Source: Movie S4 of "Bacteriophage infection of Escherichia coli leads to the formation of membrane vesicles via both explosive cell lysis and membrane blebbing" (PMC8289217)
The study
The authors add the lytic bacteriophages T4 or T7 to Escherichia coli K-12 MG1655, film the cells live by phase-contrast and super-resolution microscopy, and ask whether phage infection is connected with the formation of membrane vesicles.

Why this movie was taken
It follows individual cells at higher magnification than the population movies. E. coli MG1655 was mixed with T4 phage (multiplicity of infection 0.1 in the liquid assay) and spotted on LB medium solidified with gellan gum. Single phase-contrast field with no fluorescent marker; the dark rods are bacteria. Phage particles are not labelled. The frame interval and total duration of this movie are not stated, and no clock is printed. The bar in the frames is unlabelled; the matching figure gives 2 µm. The identification as the T4 movie comes from the figure legend and file order, not from a label in the frames.

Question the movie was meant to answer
What happens to the shape and appearance of individual cells after T4 phage is added, how quickly does any change occur, and where on the cell does it begin?

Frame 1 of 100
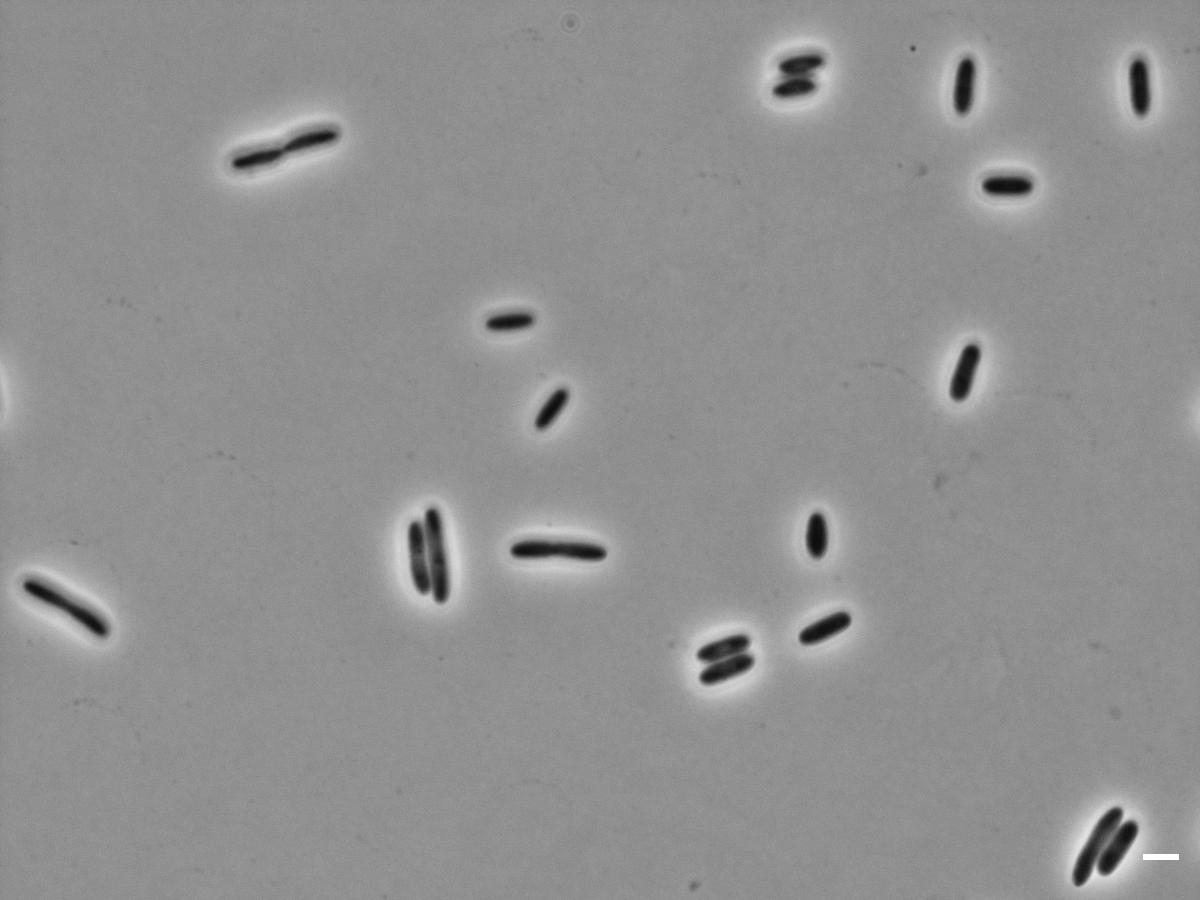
These E. coli cells are intact and turgid, and several are in the division cycle. Each rod holds its shape because the peptidoglycan wall, together with the outer membrane anchored to it, resists the outward pressure of a crowded cytoplasm. That dense cytoplasm makes the cells dark in phase contrast, so darkness here serves as a readout of an unbroken envelope. Most rods are about 2.5 to 4.5 µm long. The longest reach about 6 µm, and one deeply constricted cell about 7 µm. A few narrow at midcell, where the division machinery is probably building a septum. Side-by-side pairs are probably recent sisters. Paler patches inside some cells may be nucleoids, or overlap of the phase halos of close neighbours.

T4 is known to bind LPS and OmpC on K-12 [PMC5221442], inject its DNA, and turn the cell over to making phage. Later its holin opens the inner membrane, endolysin cuts the peptidoglycan, and spanins disrupt the outer membrane. The movie tests whether the envelope then fails gradually or abruptly, whether failure starts at a pole, the septum or the side wall, and whether membrane remnants close into vesicles.

No cell has yet bulged, rounded or faded. This does not show that they are uninfected: the phages are unlabelled, and early infection need not alter cell shape. At a multiplicity near 0.1, most cells would probably escape the first round.

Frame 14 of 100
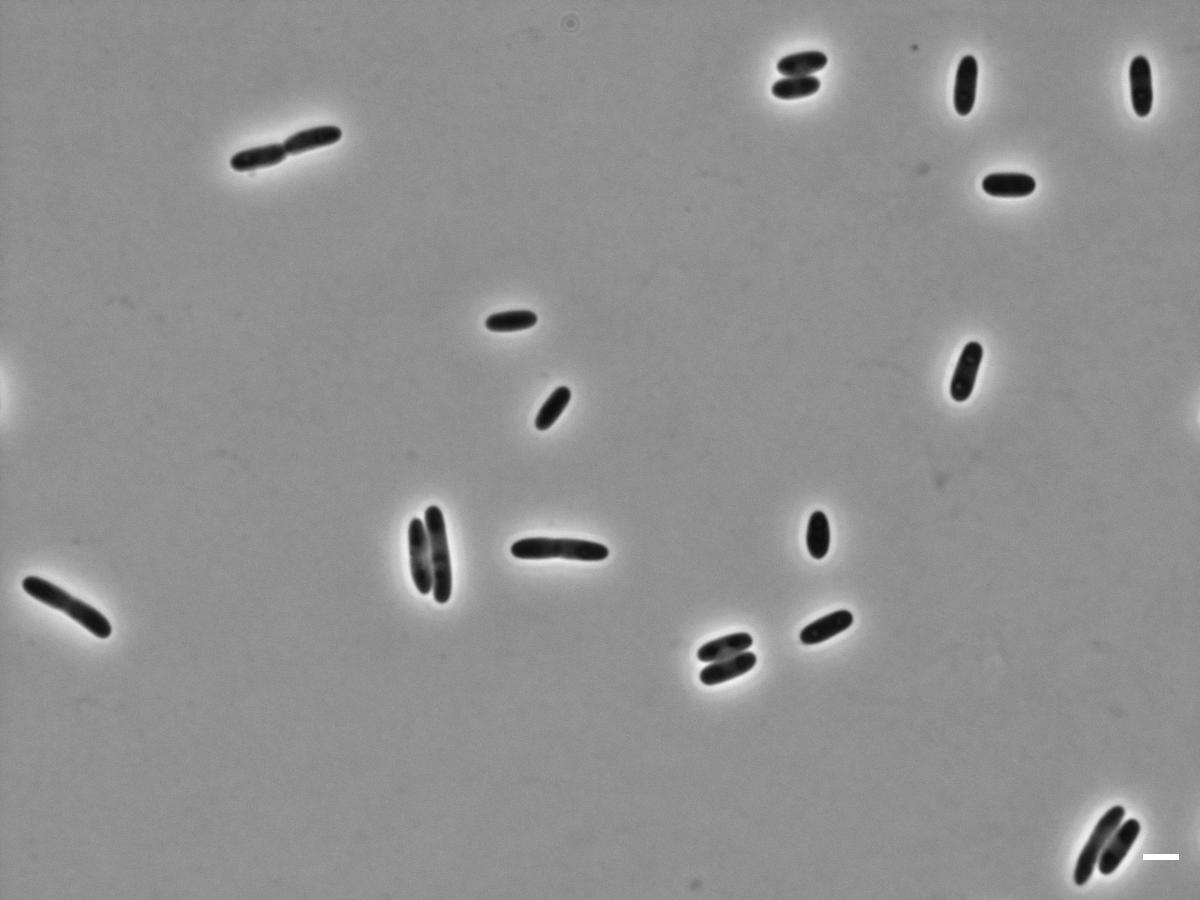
The envelope is still holding in every cell: none has bulged, rounded, faded or shed a visible vesicle, so no infected cell here has reached lysis. The rods look wider and sharper than at the start, but all of them changed together between the first and second frames. That is a focus shift, not swelling.

The cells have elongated by no more than about one percent once focus is matched, and no pair has separated. Slow adaptation to the gel is a weak explanation, because in the study's companion population movie in which no lysis is seen, presumably the phage-free one, cells enlarge from the first minutes. Either only a minute or so has passed, or growth has stopped. T4 is known to shut off host gene expression soon after DNA injection, so field-wide stalling could mean that many of these cells are already infected. Stalled growth cannot pick out individual infected cells, because the whole field shares it.

The midcell constrictions and the paler internal patches now show more clearly but stay in place. T4 is known to break down the host nucleoid before lysis, but phase contrast gives no clear sign of that here. Any phage production remains hidden behind an intact wall.

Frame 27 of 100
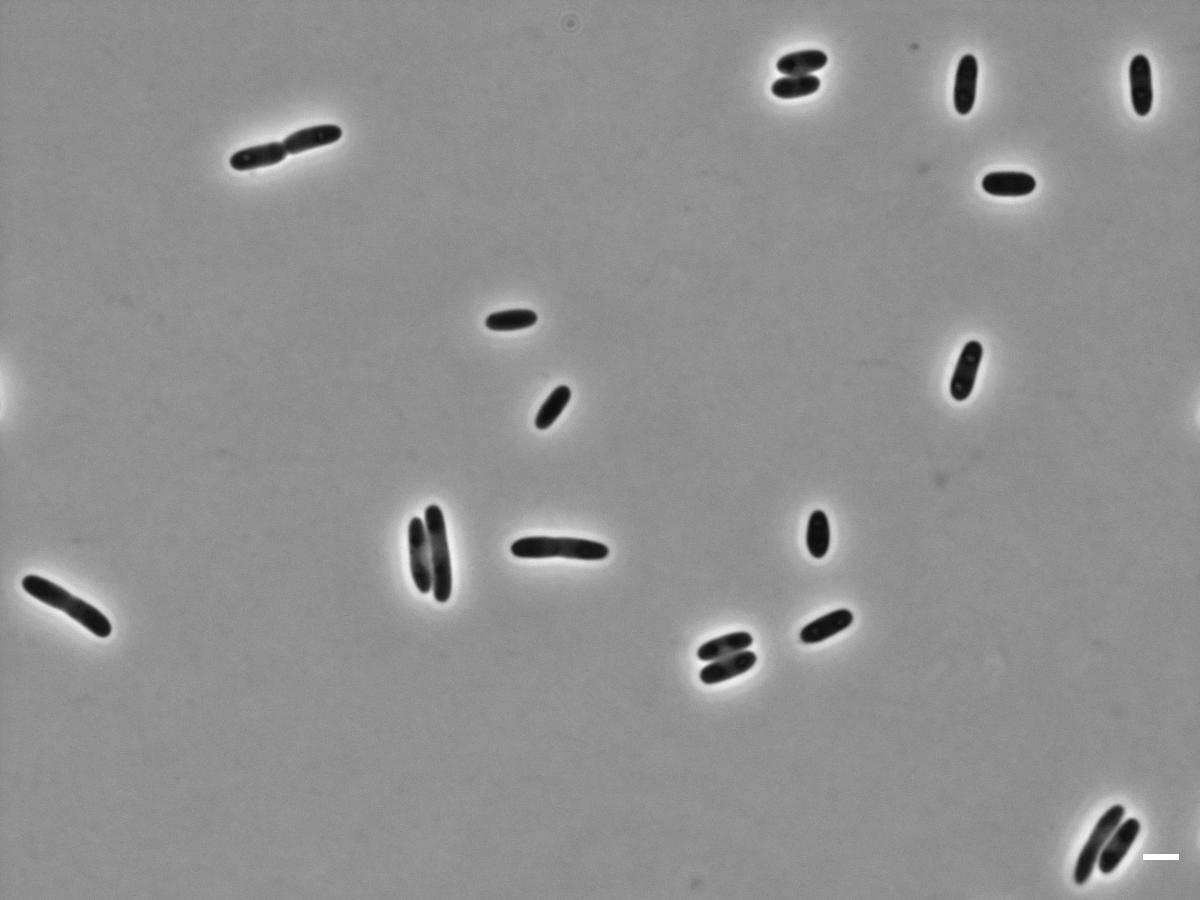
The population remains structurally unchanged: every cell keeps its rod shape and dense cytoplasm, with no bulge, lysis or visible vesicle. Brief softening and paling affect the whole field together and then reverse, so they are focus changes, not leakage of cytoplasm.

The cells also show no measurable elongation. The most deeply constricted cell still has its two halves joined at the septum, and the shallower midcell constrictions have not advanced. Either the time covered is still very short, or growth and division are arrested across the field. Host shutoff by T4 would do this, and it would require that most cells here are infected, so that local exposure exceeded the nominal multiplicity of 0.1. Phase contrast cannot yet separate these explanations. If phages are maturing inside, the holin has probably not triggered, leaving the wall uncut and turgor contained.

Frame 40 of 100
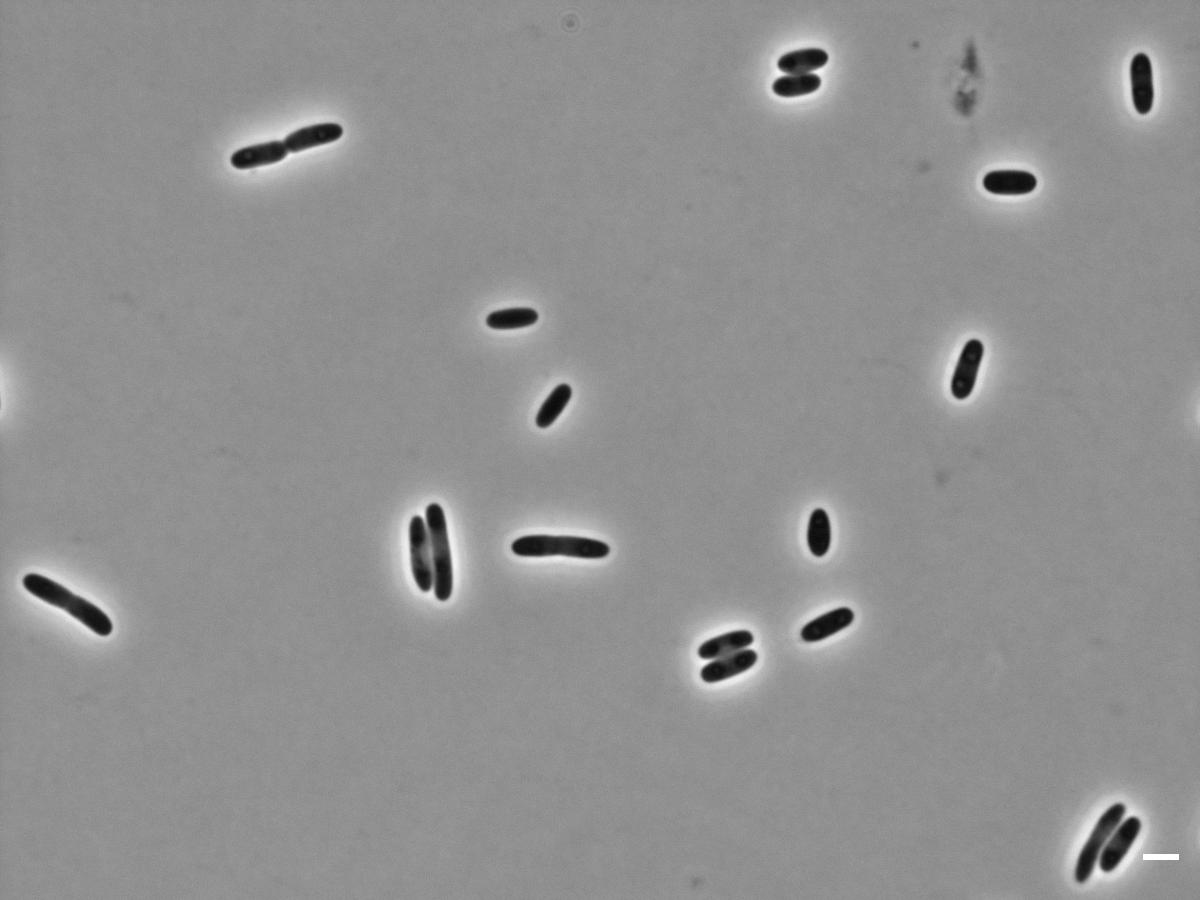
The first cell has lysed, and it went abruptly but in two visible steps. The solitary upright rod near the top pair was still smooth, dense and rod-shaped two frames ago. One frame ago its upper half had emptied, with hazy material outside the side wall there and a tuft beyond the upper pole, while its lower half was still a smooth, grey rod end. Now only ragged clumps lie along its former axis. The envelope therefore failed within one frame interval, and much of the residue dispersed during the next. The last intact frame shows no bulge, rounding or fading, though a brief phase could fall between frames.

This fits T4's known program: holin triggers suddenly, endolysin cuts the peptidoglycan, and turgor bursts the weakened wall. Phage cannot be seen, so that cause is inferred. Because the upper half emptied first, the breach was probably in that half. Material lies outside both its side wall and its pole, so the exact point is unresolved. The grey clumps could be envelope fragments, residual cytoplasm or closing vesicles.

The other cells remain intact and have not measurably elongated. Lysis is therefore asynchronous, whether they are uninfected or infected later.

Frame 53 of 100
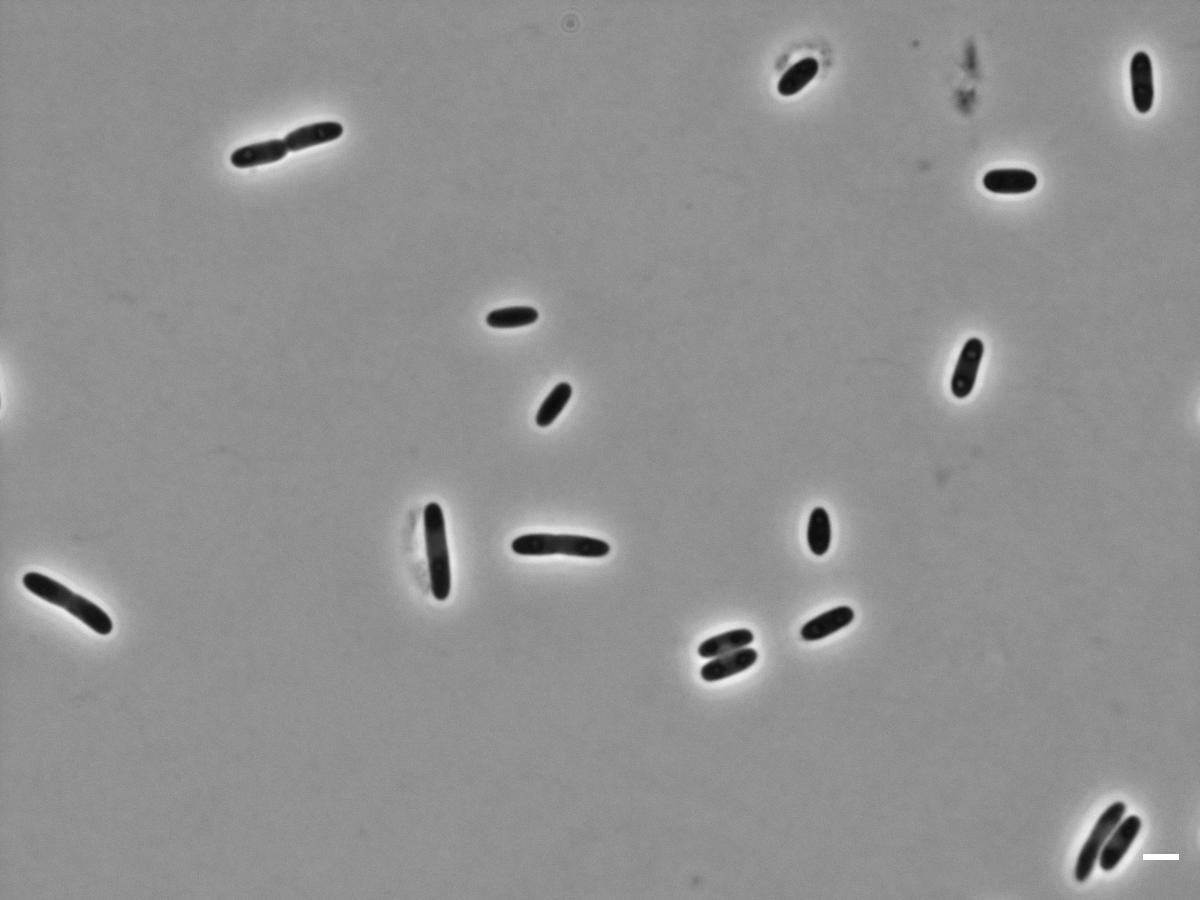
Two more cells have lysed, so the envelope is failing cell by cell. The shorter rod of the long side-by-side pair, then the upper rod of the top pair, each broke within a single frame interval, with no captured bulge or fading beforehand. This repeats the first lysis and fits holin-triggered collapse, although phage remains unseen.

In the long pair, the dead cell was first a grey ghost still shaped like a rod. One frame later its outline bowed outward and its interior cleared, suggesting that the envelope lost its stiffness and spread after most contents had gone. In the top pair, the dead cell became an arc bowed around its partner. The survivor pivoted by roughly 30° into the vacated space over two frames, probably pushed by released turgor or freed from contact. Neither event shows where the breach began, and the grainy remnants cannot be resolved as vesicles.

Both neighbours remain dense, so close contact does not force simultaneous lysis. They may be uninfected or at a different stage of infection. The first remnant has hardly changed since it formed, so what is left there is probably not freely diffusing cytoplasm. The intact cells still show no clear growth.

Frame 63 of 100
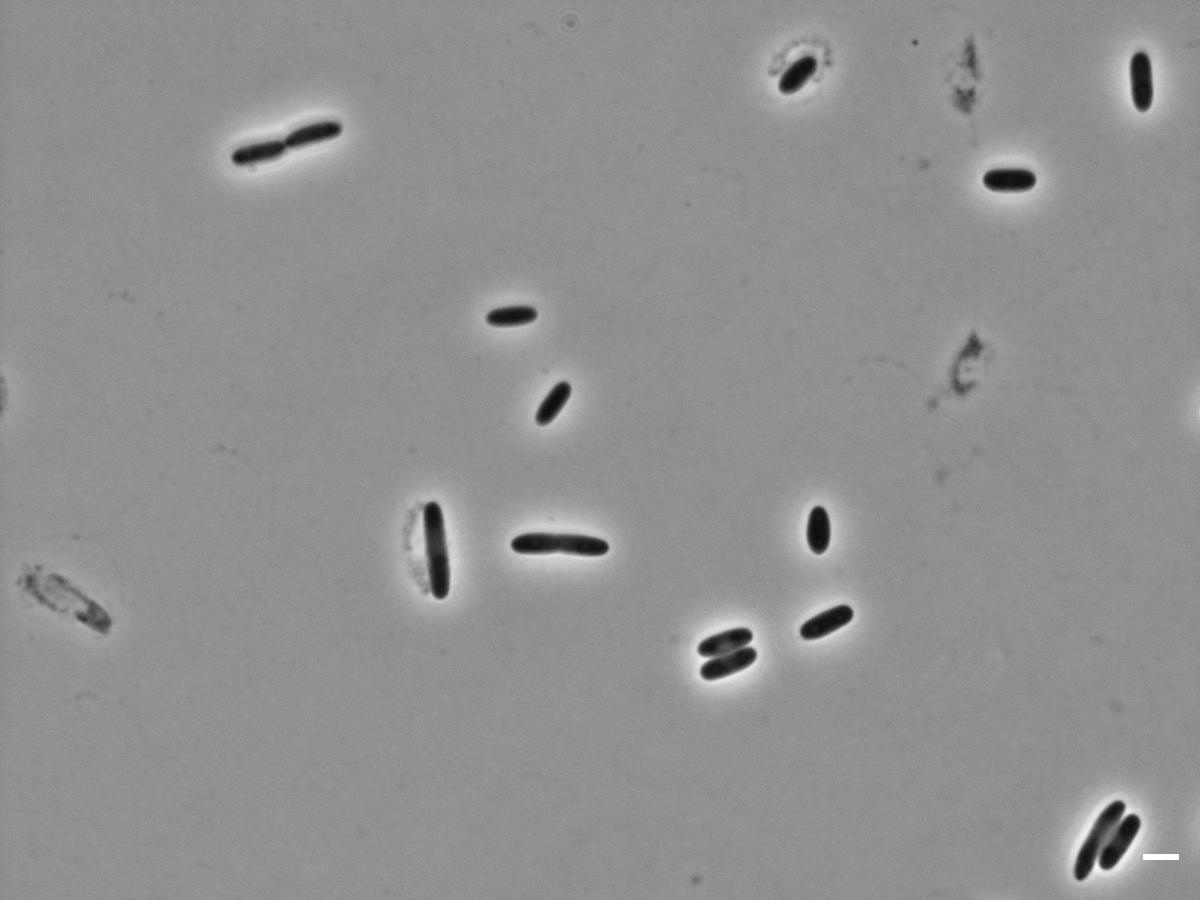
Lysis is accelerating: three more cells have burst in ten frames, as many as in all the frames before. The tilted rod below the first remnant and a cell cut off by the field edge collapsed within the same frame interval, followed by the long constricted rod. Each was dense one frame before becoming a ghost, and the two that can be seen whole had no measurable bulge. Roughly six of 21 cells have now lysed. This suggests that local T4 exposure exceeded 0.1 phage per cell, or that a second round has begun.

The constricted rod failed along its length in order. One half was already frayed, speckled and empty when the other was still a smooth grey rod end, and that second half then began to clear from its inner, septal side. The breach was therefore probably in the frayed half, and contents drained through a cytoplasm still continuous across an unfinished septum. The tilted rod left a C-shaped remnant, open along one flank, which suggests that its side wall gave way. The debris beyond its pole became distinct only a frame later and may be outflow.

The older ghosts beside survivors now show beaded outlines, clearer partly through focus. Membrane fragments may be closing into vesicles, though phase contrast cannot confirm this.

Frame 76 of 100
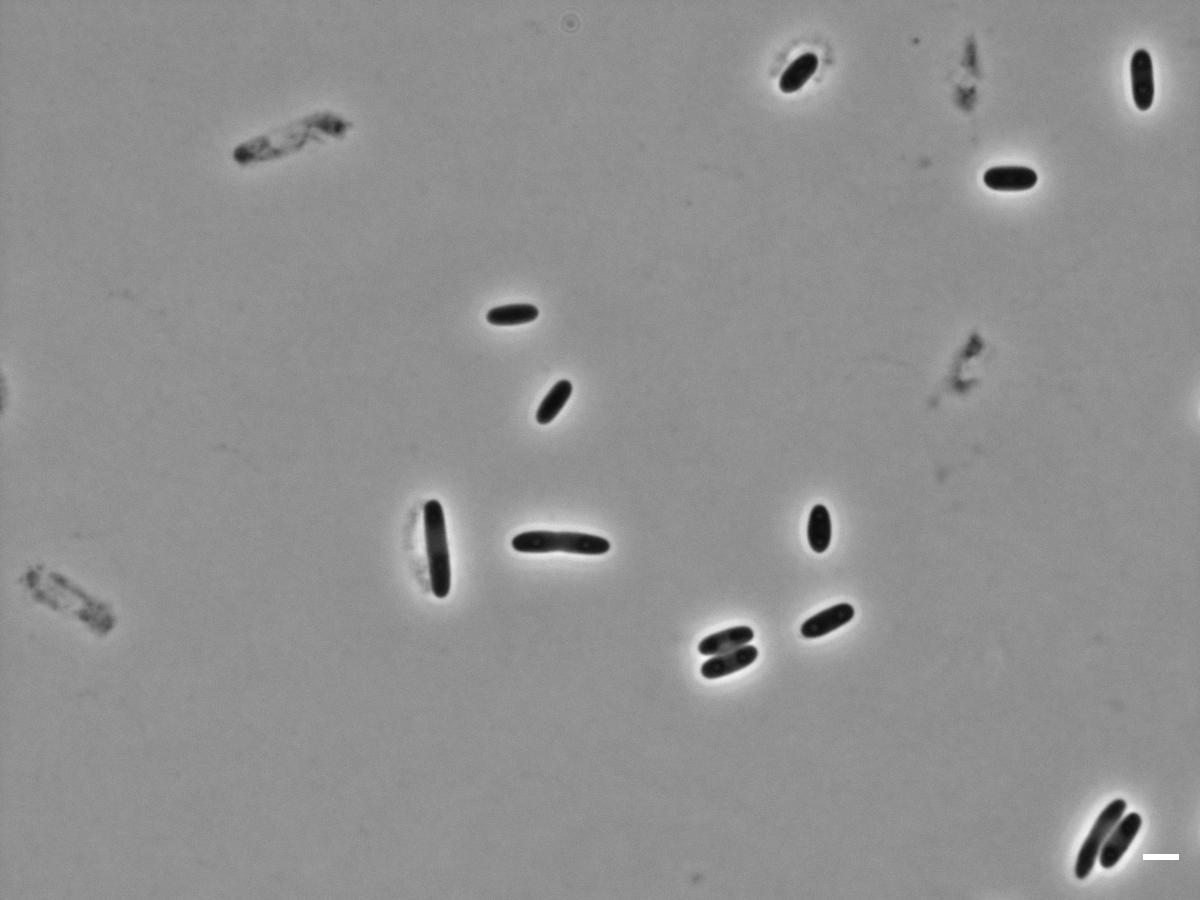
The deeply constricted cell has now lysed, and this event shows collapse in stages. Both halves were dense, then one frame later one half was frayed and largely empty, with debris projecting past its pole, while the other half was still a smooth, grey rod end. Over the next frames the second half cleared from the septal side, leaving denser clumps at the two poles. Most of the cytoplasm escaped at once, while slower material, perhaps nucleoid or ribosome-rich residue, drained later.

Both halves lost density within the same frame interval although only one was torn open. This fits rupture in one half and drainage of the other across an unfinished septum, although two coinfected sisters could also burst together. The ghost's waist is much less distinct, as expected if endolysin had cut the wall that maintained it. The exact breach point within the torn half is unresolved, and no clear bulge was captured beforehand.

The other long ghost has also lost its smooth grey end, leaving granules, so its contents were still dispersing. About seven of 21 cells have lysed, but only one in this interval, so the acceleration I reported looks more like a cluster. Survivors remain dense and show no clear growth; discrete vesicles are still unresolved.

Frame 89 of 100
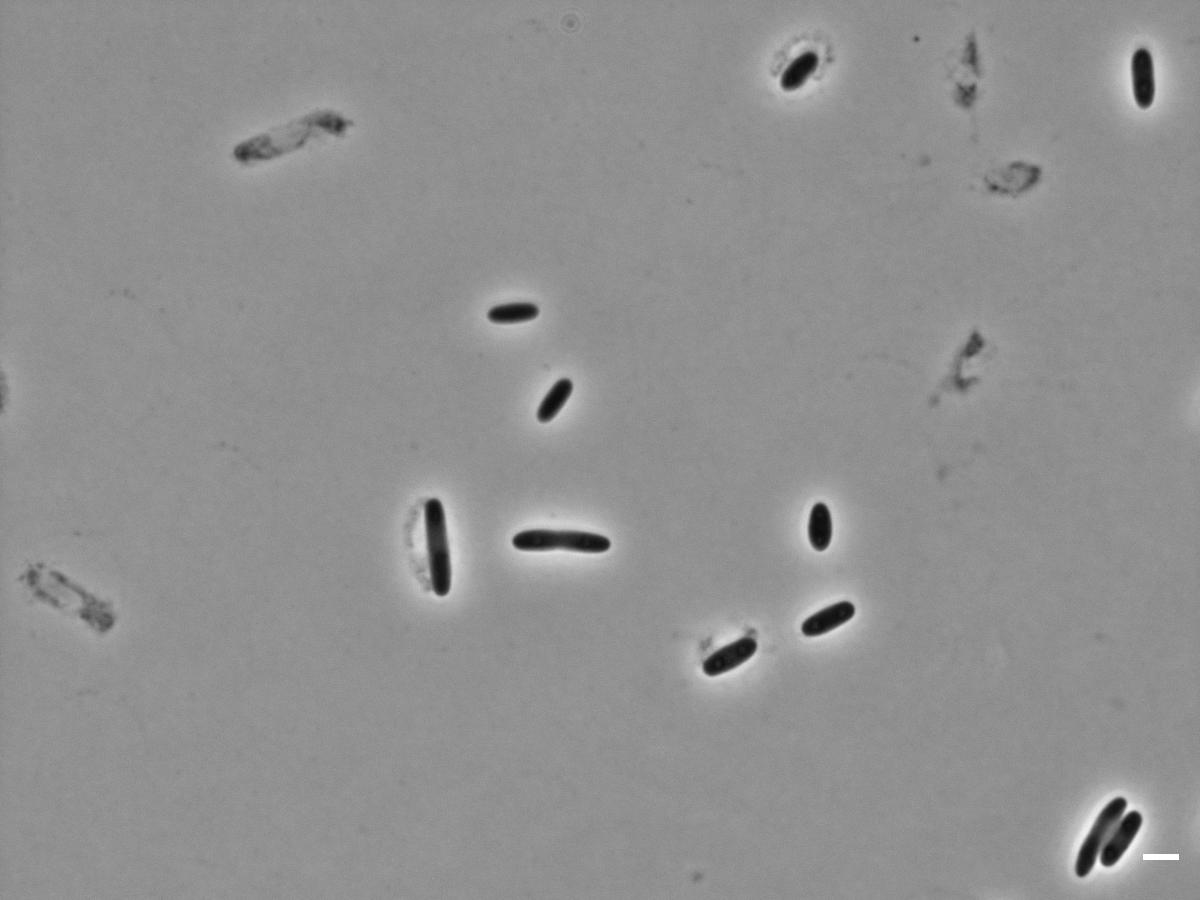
Lysis continues one cell at a time, and a bulge before rupture is now caught for the first time. In the frame just before it burst, the upper sister of the tight pair was still dense but had shortened at one pole and widened in that half by about 15 percent, bending out of its rod shape. One frame later it was a ghost. Its neighbours kept their size, so this is not focus. Such brief swelling is what a wall cut by endolysin should allow while membranes still hold turgor. In lambda, endolysin acting on the whole wall makes the long axis contract and the short axis expand [PMC10865782].

The short rod below the first remnant then burst with no clear bulge, bringing the total to about nine of 21. Its ghost is broader than the living rod, about 1.9 µm against 1.3 µm, and has lost the parallel sides, leaving a darker rim around a paler interior. That fits a flexible membrane no longer held by a wall.

The dead sister left clumps mainly near its two poles, and its survivor tilted slightly into the gap, a smaller version of the earlier pivot. Older ghosts barely changed, so what remains is probably envelope or trapped material. The sister's swelling places its weakened wall in one half, but the point of rupture and vesicle closure remain unresolved. The survivors still show no growth.

